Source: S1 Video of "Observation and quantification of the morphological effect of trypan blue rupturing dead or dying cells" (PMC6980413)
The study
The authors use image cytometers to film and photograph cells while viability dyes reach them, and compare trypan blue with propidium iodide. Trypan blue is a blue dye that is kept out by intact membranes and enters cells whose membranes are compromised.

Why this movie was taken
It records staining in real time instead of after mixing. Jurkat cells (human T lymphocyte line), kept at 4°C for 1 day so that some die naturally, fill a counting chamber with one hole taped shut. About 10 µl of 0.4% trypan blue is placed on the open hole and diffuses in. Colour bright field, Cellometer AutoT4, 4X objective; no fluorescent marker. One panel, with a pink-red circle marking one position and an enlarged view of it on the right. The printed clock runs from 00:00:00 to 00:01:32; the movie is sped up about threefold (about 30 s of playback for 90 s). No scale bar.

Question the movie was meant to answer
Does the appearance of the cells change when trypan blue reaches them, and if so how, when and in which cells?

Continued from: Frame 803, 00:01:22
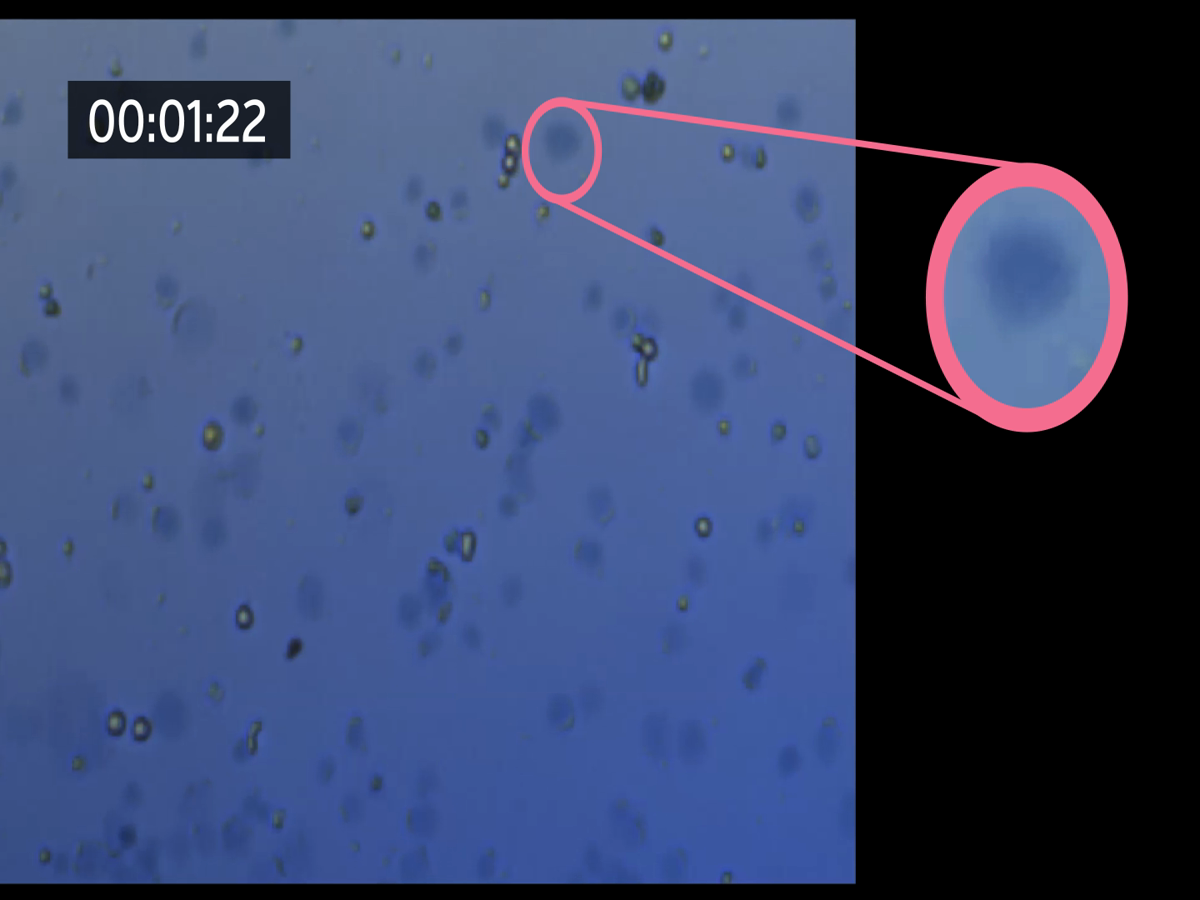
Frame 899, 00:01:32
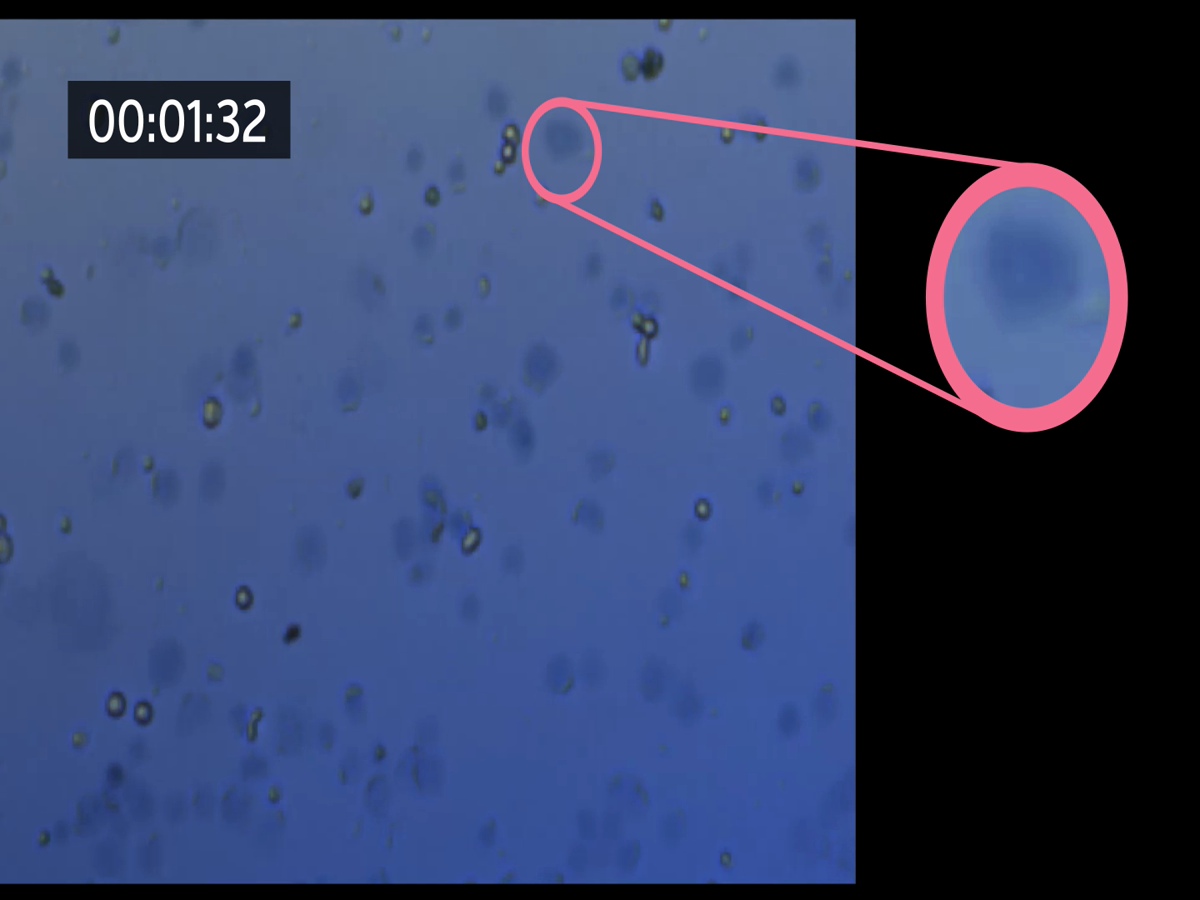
The leaky Jurkat cells are in a late phase in which dye-bound contents loosen, while most cells that have excluded trypan blue still do so. The circled cell remains anchored as a broad, uneven disc. Its core gets no darker and its edge fades further into the darkening medium, which fits binding near its limit plus slow spread of protein through the failed envelope, although defocus could contribute. The swollen ghost drifts several times farther than most neighbours and grows fainter, probably carried at a faster-flowing depth.

One more cell converts at about 87–91 s, near the side margin midway along the dye gradient. Its pale, refractile interior gives way to a soft dye-dense mass displaced to one side, with part of the refractile outline left beside it, while two compact neighbours do not change. This asymmetry suggests contents escaping through a local breach, and focus alone would not explain it. The paired bright cells and a nearby single cell keep sharp rims and bright centres in strong dye, consistent with intact membranes.

Over 92 s, cells that admit dye dull, darken, then broaden and blur. Such faint, enlarged remains could be missed or mis-sized in a viability count, but this movie does not test counting.

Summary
Trypan blue, carried in by flow and diffusion, tests each Jurkat cell's plasma membrane. An intact membrane keeps the dye out, so the cell stays compact and refractile. A leaky one admits dye, which probably binds and concentrates on intracellular proteins while the cell loses refractive contrast. Near the dye source some cells were already pale and diffuse at 0 s, and by 6–11 s several had separated into a stained mass and a refractile crescent. New conversions appeared from about 5 s. By 23 s early responders were broader and dye-dark, and cells farther away were dulling.

The circled cell, bright though slightly dimmed at 23 s, dulled clearly from about 25–27 s, kept a trace of bright centre to about 39 s and was fully stained by 43–47 s. Its core was darkest at about 50 s, while its total absorbance rose to about 58 s and then levelled off. Its stained disc widened roughly one and a half times between 45 and 90 s and faded into the darkening medium, probably as dye-bound protein spread through a failed envelope. Late responders converted from 53 s to about 91 s, while many cells stayed refractile in strong dye throughout.

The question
Yes, appearance changes, but only in some cells. As dye reaches them, they lose their bright centre and sharp rim, darken over roughly 20 s in the circled cell, then become enlarged, faint, diffuse discs, or split into a stained mass beside a refractile remnant. The circled cell shows the disc sequence at 23, 35, 47, 58 and 70 s. Neighbours in similar dye stay compact, including the bright pair at 70 and 92 s, so the responders are probably cells with compromised membranes.

The movie answers how and when clearly, and which cells only partly, because no independent marker identifies dead cells. The one-sided splitting favours rupture over even swelling or defocus, and a companion movie at 10X resolves stained contents spilling from one cell and a stained mass beside a crescent in another. This movie alone cannot say whether trypan blue causes the rupture. In the companion movie with propidium iodide I see no large diffuse bodies over 10 min, which points toward the dye, although bright field cannot show which of those cells took up propidium iodide.

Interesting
First, leaky cells converted at different times even among close neighbours. This could mean graded membrane damage, or membranes failing during recording. I am fairly sure of the timing differences, less of the cause, since local dye differs with depth. Uniform rapid perfusion with propidium iodide loaded beforehand would separate existing leaks from new ones.

Second, the circled cell lost its bright centre before its main broadening, suggesting permeability comes before structural collapse. Dye entry alone does not force collapse: in the companion movie, heat-killed Jurkat cells become densely stained over 10 min yet stay compact. Heat probably fixes their proteins in place, so collapse may need soluble contents, a fragile envelope, or both. Perfusing dye-free vehicle of matched osmolarity, with fluorescent membrane and cytosolic protein labels, would test whether dye binding, osmotic shock or existing damage drives it.

Third, the circled cell moved less than a tenth as far as most drifting neighbours I followed, before and after staining, and its remains stayed too. It was probably stuck to the chamber surface, with residual adhesion surviving collapse. I am moderately sure; slower flow at its depth is possible. Depth-resolved imaging in coated and uncoated chambers would tell.

